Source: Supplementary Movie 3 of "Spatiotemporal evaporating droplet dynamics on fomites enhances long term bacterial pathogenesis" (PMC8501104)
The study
The authors let small droplets (about 0.5 µl) carrying Salmonella Typhimurium dry on surfaces, as a model of contaminated objects. They compare fluids (saline, pure water, dextrose, mucin) and live, flagellin-deficient (ΔfliC) and fixed dead bacteria, and ask how the fluid affects where bacteria end up and how they fare afterwards.

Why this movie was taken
It is the live view of a droplet edge in mucin solution (0.6 wt%), a nutrient-rich medium. Red marks the bacteria, which carry red fluorescent protein; the mucin is not labelled. The strain is not stated for this movie (probably wild type). Single panel, 63x on a Leica SP8 microscope, droplet on a glass coverslip in room air (25–28 °C, 44–48% relative humidity). Scale bar 20.4 µm. No clock is shown and the frame interval is not given; droplets in this study dry in about 3–7 min, and filming was meant to run until drying was complete. The text printed at the bottom is the authors' label, not something measured in the frames.

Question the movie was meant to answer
How do the bacteria near the droplet edge move and become distributed as the mucin droplet evaporates?

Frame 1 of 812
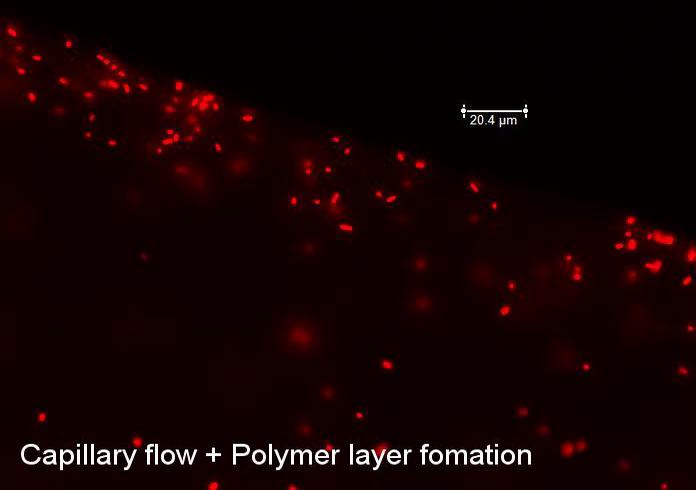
Salmonella Typhimurium, a rod-shaped bacterium roughly 2 µm long, is suspended here in a drying mucin droplet, and its red fluorescent protein makes each cell visible while the mucin stays unseen. Live wild-type cells can swim with flagella, but a drying droplet also moves them passively. In other pinned droplets, water evaporates fastest at the thin rim, and replacement fluid flows outward and carries particles with it. Mucin, a large glycoprotein, should also concentrate as water leaves, thickening the fluid and perhaps trapping cells in a gel-like layer. The movie asks how these processes distribute the bacteria; the printed label is the authors' interpretation.

The bacteria are already unevenly distributed: many lie singly or in small, patchy clusters within about 20–30 µm of the rim, while the interior, including the close-up region, holds few. This fits outward transport before filming began, although attachment to the glass could contribute, and one frame shows neither flow nor swimming. Rim cells are mostly sharp, as expected where the liquid wedge is thin. Several interior cells are blurred, so they probably sit above or below the focal plane in deeper, still-liquid fluid. No continuous bacterial ring or visible sign of a mucin layer has appeared yet.

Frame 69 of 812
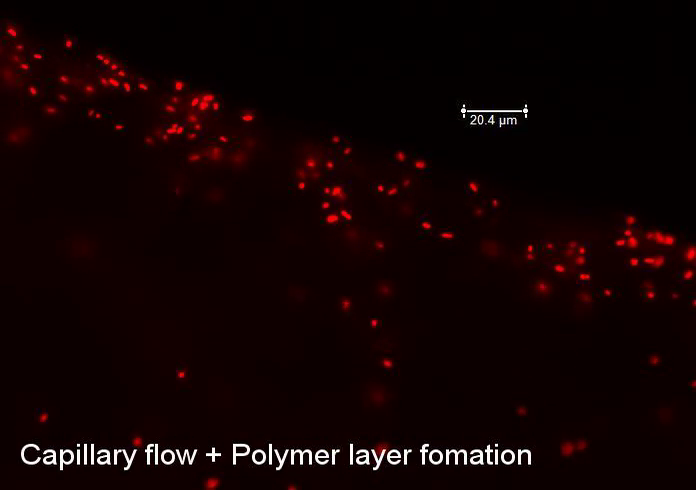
Evaporation is now visibly carrying *Salmonella* outward: interior bacteria converge on the rim along roughly parallel paths, as expected for capillary flow. Swimming cells would more likely scatter in different directions, though some motility could be hidden within the drift. The outermost cells hold their places, so the contact line is probably pinned. A few interior cells also stay put while neighbours pass, probably because they are stuck to the glass.

The arriving bacteria brake before reaching the edge. One bright cell or small clump travels about 40 µm, sharpening as it enters the focal plane in the thinning wedge, then slows abruptly and settles behind cells already held roughly 25 µm from the rim. Nearer cells creep only a few micrometres. In simple pinned droplets flow usually speeds up toward the edge, so this slowing suggests added drag, perhaps from concentrating mucin, although contact with glass or crowded neighbours could also do it. The band therefore grows on its inner side.

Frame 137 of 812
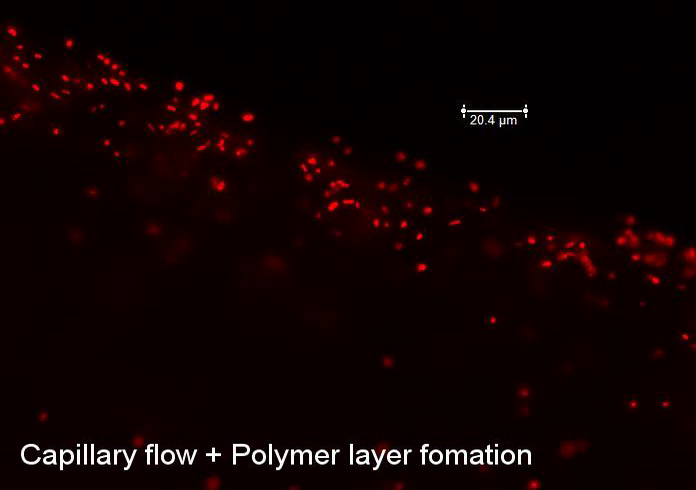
Capillary flow keeps bringing *Salmonella* out from the droplet's interior, and the bacteria brake progressively as they near the rim. One cell moves about 18 µm per sampled step at first, then only 3–4 µm, ending nearly stalled about 25–30 µm from the edge with open space ahead. Crowding or cell contact therefore cannot explain its stop; that favours resistance from mucin concentrating near the rim, although glass contact or a tightening liquid wedge remain possible. Other cells slow more gradually, and new arrivals widen the band's inner side while leaving gaps along the rim.

One interior cell stays in place as another passes it, which supports attachment to glass. By the end, such fixed cells and many outermost rim cells blur while inner-band cells sharpen. Focus has probably shifted, so some apparent gain in cells is newly focused bacteria at another height, and the band probably has depth. Swimming is not evident in these shared, inward-to-rim paths.

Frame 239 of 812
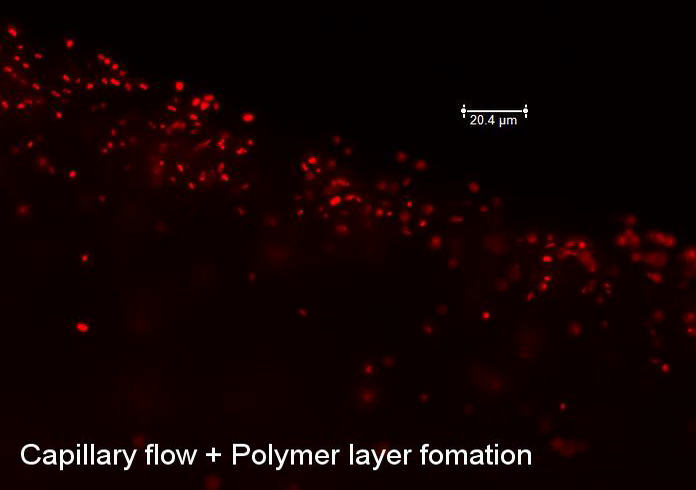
Evaporation still draws fluid and *Salmonella* toward the rim at much the same pace, but the cells stop far short of it and pack the band from its inner side. One blurred interior bacterium sharpens as it advances about 15 µm in one sampled step, then about 3 µm, then roughly 1 µm or less, nearly stalling some 25 µm from the edge. Four bacteria following a similar path slow in turn, and gaps of up to about 15 µm shrink to roughly 2–4 µm, without obvious contact.

This stacking means transport itself fades over a short distance. A mucin-rich, viscous or gel-like zone extending inward from the rim would explain it, although drag from the glass remains possible. Cells already in the band barely shift, consistent with trapping and a pinned edge. One bright interior clump fails to advance as its neighbours do, possibly because it touched the glass. Blurred rim cells elsewhere hold position, so focus, not cell loss, probably explains their dimming.

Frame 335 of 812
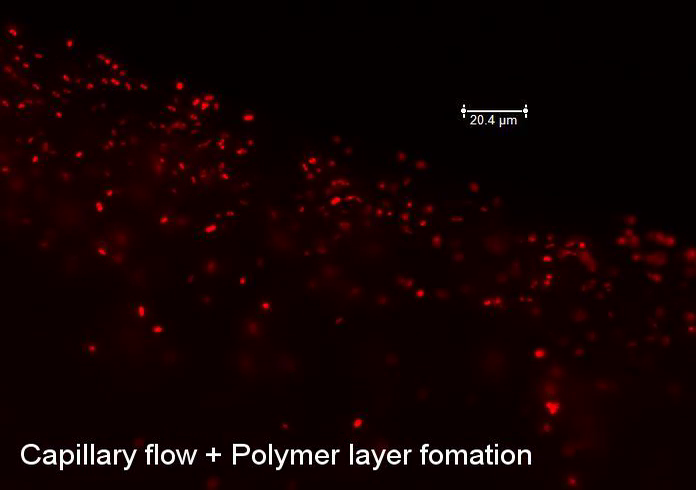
Evaporation keeps drawing *Salmonella* from the droplet's interior, but the cells now slow farther from the rim, so the band thickens inward. One bacterium's advance falls from about 14 µm to 7, 5 and 4 µm over equal intervals, leaving it still creeping about 40 µm from the edge. Others linger at similar depths, while cells already in the band barely move and the edge stays pinned. This pattern fits a mucin-rich, resistant zone spreading inward, although glass drag or cells travelling at different heights could contribute. The gain in bacteria is delivery, not growth, which is too slow for a minutes-long drying.

The bright interior clump I called possibly stuck was not held permanently: it travels roughly 20 µm obliquely, then stalls about 70 µm from the rim, turning and slipping slightly back as neighbours pass. Local flow, brief glass contact or weak motility could explain this. A larger clump deeper inside still advances about 11 µm per interval, so outward transport remains active there.

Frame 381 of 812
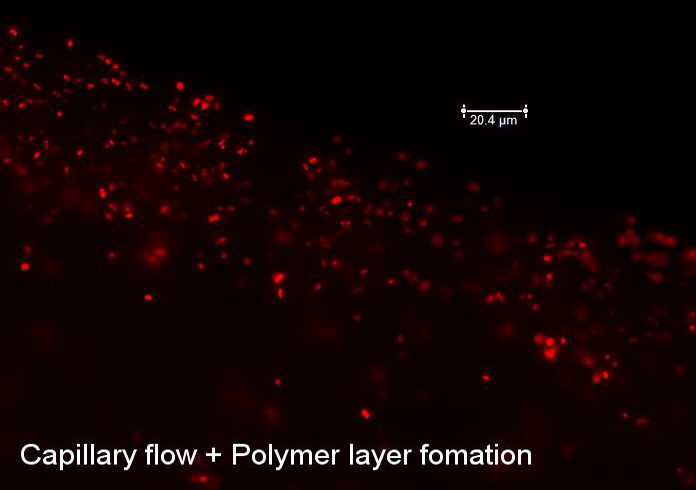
Evaporation still pulls *Salmonella* outward, but the braking zone now reaches deeper, so bacteria queue well inside the band. The large clump that was advancing freely slows from about 9 to 5 and then 2 µm per sampled step and closes an approximately 17 µm gap to about 5 µm behind a cell creeping at about 1 µm, some 40–45 µm from the rim. A later arrival falls from 7–9 to 2–3 µm per step about 50 µm in, and another nearly stalls above 60 µm. Newcomers still enter quickly, so the flow has not simply died everywhere.

The clump that had stalled about 70 µm inside is released: it blurs as an out-of-focus body comes up to it, then moves about 15 µm outward and brakes again near 50–55 µm. It probably left a slow layer near the glass for faster fluid at another height, so that stop was not gel trapping. Rim cells meanwhile hold position while inner cells creep, which suggests graded resistance: probably concentrated mucin near the edge and softer, still-deforming fluid behind it. One bright rod about 80 µm inside turns but drifts only about 3–4 µm while another bacterium moves faster, which fits brief adhesion or a slower layer near the glass better than directed swimming.

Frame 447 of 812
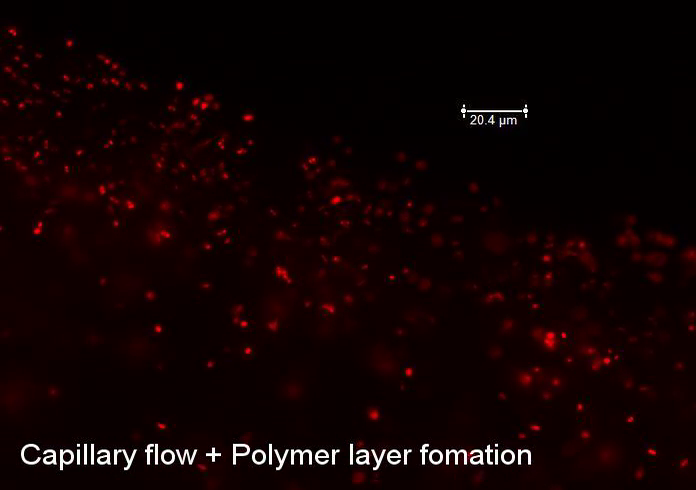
Evaporation keeps delivering *Salmonella* from the interior, but cells now brake about 55–60 µm from the rim, so the slow zone reaches deeper still. A loose group of four advances together at about 10–12 µm per sampled step, then drops to roughly 3 and 2 µm. A pair following it falls from about 14 to 6 and 3 µm and closes in from behind. The group largely keeps its arrangement and slows with open space ahead, so the local fluid, rather than collisions, is probably slowing it. Concentrating mucin remains the likeliest cause, although the mucin itself is unseen.

Ahead of them, another bright clump, about 45 µm in, creeps only a couple of micrometres, and the rod trailing it catches up until the two appear to touch. Rim cells still hold their places. The bright rod about 80 µm inside turns but stays put while another bacterium passes close beside it and moves on quickly. This strengthens the case for glass attachment, since the surrounding liquid clearly still flows.

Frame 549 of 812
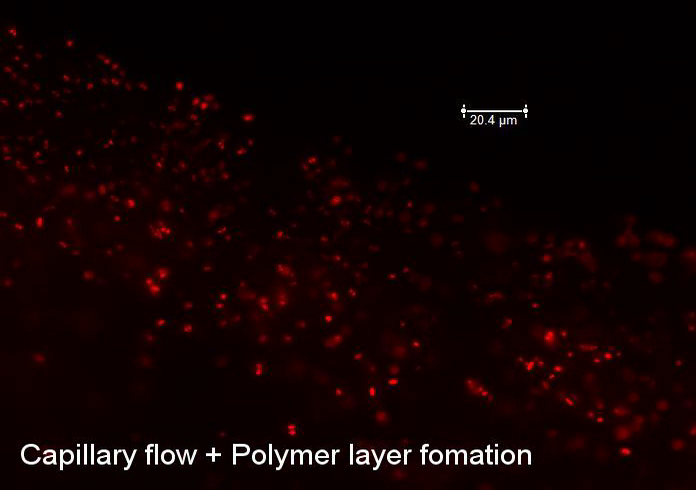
Evaporation is still drawing *Salmonella* outward, and the deepening slow zone now brings arrivals almost to a halt about 60–65 µm from the rim. One bacterium covers about 19 µm in a sampled step, then 9, 5, 5 and 2–3 µm. A close pair slows from about 9 to 6, 2 and 1 µm, with its cells drawing together until they are hard to separate. Others queue behind them, so the band grows inward as a loose, multilayered deposit instead of a tight ring at the edge. A later two-cell clump or dividing cell still moves about 10 µm per step near 75–80 µm, so flow remains active just behind the slow zone.

The clump about 45 µm in has essentially stopped, as have the rim cells. This fits viscous mucin immobilising bacteria progressively inward, although the wedge also tightens as liquid leaves. The bright rod near 80 µm drifts only about 3 µm while neighbours move past, still consistent with glass attachment, but its blurring leaves its height uncertain.

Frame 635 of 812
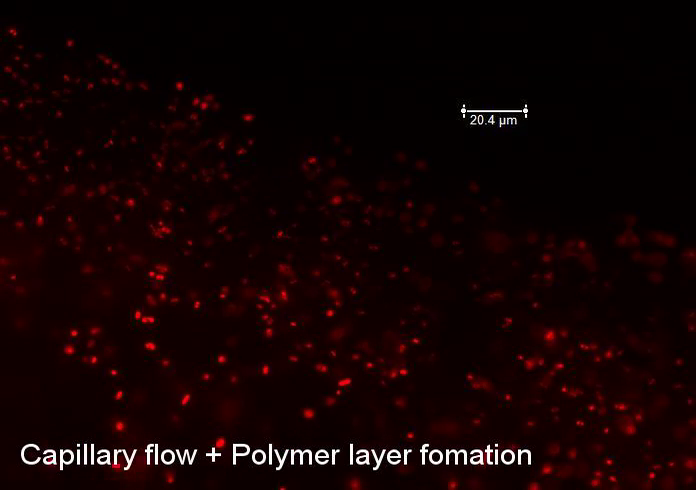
Evaporation is now bringing *Salmonella* out of the interior in greater numbers, and the arrest front has retreated further, to about 70–80 µm from the rim. Two bacteria arriving together drop from about 13–14 µm per sampled step to 4–6, then 2–3 µm, and their spacing halves as the leading cell brakes first. The cell behind them falls from about 13 to 4–5 µm. The two-cell body that was still moving freely near 80 µm has slowed steadily to about 1 µm per step.

A rod roughly 95 µm in still covers about 9 µm, so fluid remains mobile just behind the front. Newcomers enter no faster than before; the larger influx therefore probably reflects bacteria becoming concentrated in the shrinking liquid, though a falling droplet surface could also bring more into focus. Band and rim cells stay locked, as expected if thickening mucin traps bacteria progressively inward, giving a broad deposit. Shared paths and smooth braking again give no clear sign of swimming.

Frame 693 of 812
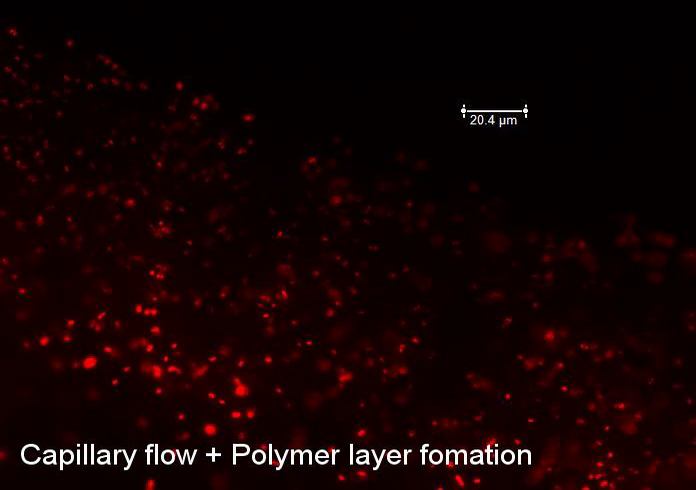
The droplet now slows bacteria roughly 85–95 µm from the rim, so the mobile fluid retreats further into the interior while evaporation keeps bringing cells outward. An early arrival falls from about 13 µm per sampled step to 6, 4–5 and then 1–2 µm. A large clump drops from about 7 to 1 µm, and the rod that had still been moving freely fades from about 4 µm to less than 1 µm. A second bright clump slows from about 9 to 5 and 3 µm.

Late in this interval, another clump just over 100 µm in is still carried outward at about 0.5 µm per frame, a pace like that of earlier newcomers, so liquid immediately behind the slow zone still flows freely. Large clumps and single cells brake alike, as expected if thickening mucin slows the shared fluid. Because newcomers keep their speed, braking depends on where a cell has arrived rather than on a general loss of flow. Rim cells stay locked. Some inner cells blur as they creep, so dimming cannot be read as death.

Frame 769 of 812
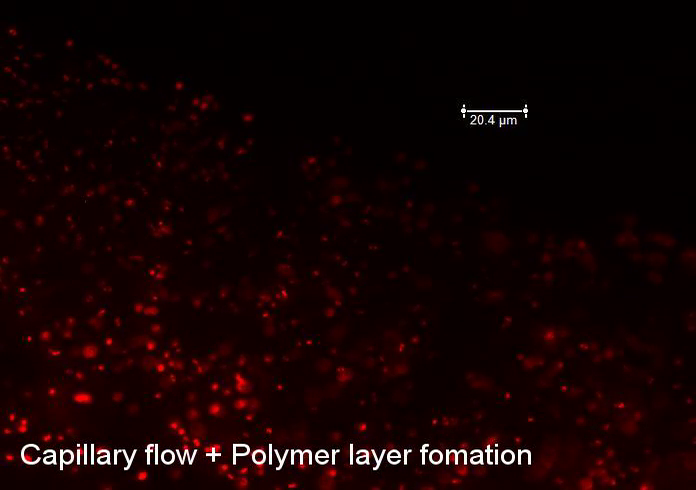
The slow zone now extends almost to the innermost part of the droplet in view, so *Salmonella* come to rest across a zone reaching about 110–115 µm from the rim. The clump that was still moving just over 100 µm in advances about 5 µm, then 2 µm, and stops about 95 µm in. A later, irregular clump moves about 3 µm, elongates or turns, and halts about 100 µm in. By the second half of the interval nearly every cell out to about 110 µm holds its place.

Transport has not ended, however. In the deepest visible corner, newcomers still enter, advancing up to about 9 µm per sampled step beyond 130 µm and about 3 µm per step at 120–130 µm before braking like their predecessors. The flow therefore persists and has mostly moved out of view, as expected if a mucin-rich zone keeps spreading inward. In sucrose droplets, particles likewise become motionless behind a front that recedes from the edge (PMC6289994), although mucin may act differently. No cell swims against the arrest, which shows immobilisation but not death. Several stalled clumps blur into discs while others sharpen, so focus or the layer's height probably changed.

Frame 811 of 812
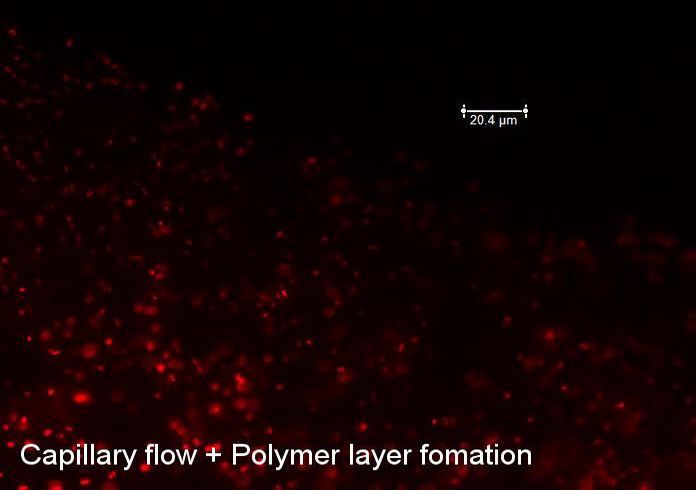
Outward transport has faded from nearly all of the visible droplet, leaving *Salmonella* fixed where the flow dropped them. From the rim to about 120 µm inside, cells and clumps keep their positions and their spacing. The last bacteria at 120–130 µm slow from about 3 µm per sampled step to less than 1 µm, and a few newcomers still appear and creep at the inner limit of view. The slow zone has therefore reached that limit; whether flow has failed altogether or only retreated deeper cannot be told, and neither can whether drying is complete.

The deepest bacteria lose sharpness in place from about midway through the interval, probably because the drying layer settles or focus drifts. This does not show cell loss or death.

The final distribution is a broad, loose deposit without a compact ring at the edge. It looks sparser near the rim now, but those locked cells have blurred rather than left, so the true deposit is probably about as dense there as inside. Its inward build-up fits a mucin-rich zone spreading from the rim and trapping cells carried by capillary flow, but that layer is inferred. Locked cells also reveal no swimming; survival would need a separate assay.

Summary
Evaporation draws fluid from the droplet interior toward a pinned rim, and this flow carries *Salmonella* with it. At frame 1, scattered cells already lie within about 20–30 µm of the edge. Interior bacteria then converge on the rim along shared paths but brake before reaching it. The zone in which cells barely creep reaches about 20 µm inside by frame 137, 30 µm by frame 239, 50 µm by frame 447, 60 µm by frame 549, 70–80 µm by frame 635, 90 µm by frame 693 and 110–120 µm by frame 769, so it spreads faster late on. Earlier arrivals stay locked, so the deposit grows from its inner side. By frame 811 the slow zone has reached the inner limit of view, and bacteria are fixed as a broad, loose deposit at several heights. Mucin, concentrating as water leaves, probably turns the fluid viscous or gel-like from the rim inward and traps cells; the mucin itself is unseen. Newcomers stay fast just behind the slow zone until it leaves the view, so a general failure of flow is not shown. Without a clock, these stages cannot be given in minutes.

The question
Bacteria near the edge are carried outward, slow smoothly, and stop progressively farther from the rim. They end as a broad, inward-growing deposit, not a compact edge ring. The movie answers how they move and distribute clearly for this one stretch of edge: frames 69–239 show early braking, frames 335–693 the retreating arrest zone, and frames 769–811 its arrival at the limit of view. Almost every moving cell heads for the rim, with no clear sign of swimming or of returning flow. It answers why only partly. In the same study's dextrose movie, bacteria reach the rim and line it as a thin strip, and in its saline movie (flagellin-deficient cells) they also lie along the very edge. Stopping short of the rim is therefore not general to drying droplets, which favours mucin. Added polymer that raises viscosity is also known to resist outward flow and leave fewer particles at the edge (PMC5428518). Still, unlabelled mucin, glass drag and the changing liquid height remain unseparated. Focus changes limit cell counts: rim cells blur late on but do not leave. Drying may be incomplete, and the droplet centre and cell survival are not shown.

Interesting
1. Bacteria stop without obvious contact, leaving gaps between them. Thickening mucin may space cells apart, perhaps altering access to water and nutrients. I am confident of the stalling, but only moderately of the cause. Labelled mucin, tracer beads for local viscosity and three-dimensional imaging would test it.

2. Some bacteria paused well ahead of the slow zone. One rod about 80 µm inside turned and barely drifted while neighbours passed (frames 381–549); a clump stalled about 70 µm inside but was later carried on as it left focus (frames 343–381). They may be tethered to the glass through flagella or fimbriae, or simply lie in slower fluid near it. My confidence is low. Tracking their height in Δ*fliC*, fimbrial-mutant and fixed cells would separate these.

3. Clumps arrived throughout and braked like single cells. A bright body that may be a clump came in during frames 1–69, and a clear one by frame 335, so at least some clumping probably predates late drying; mucin may also bind or crowd bacteria together as it concentrates. I am fairly sure of the shared braking, but unsure of the clumps' origin, since focus can merge neighbours. Clump counts before and during drying, with and without mucin, would help.

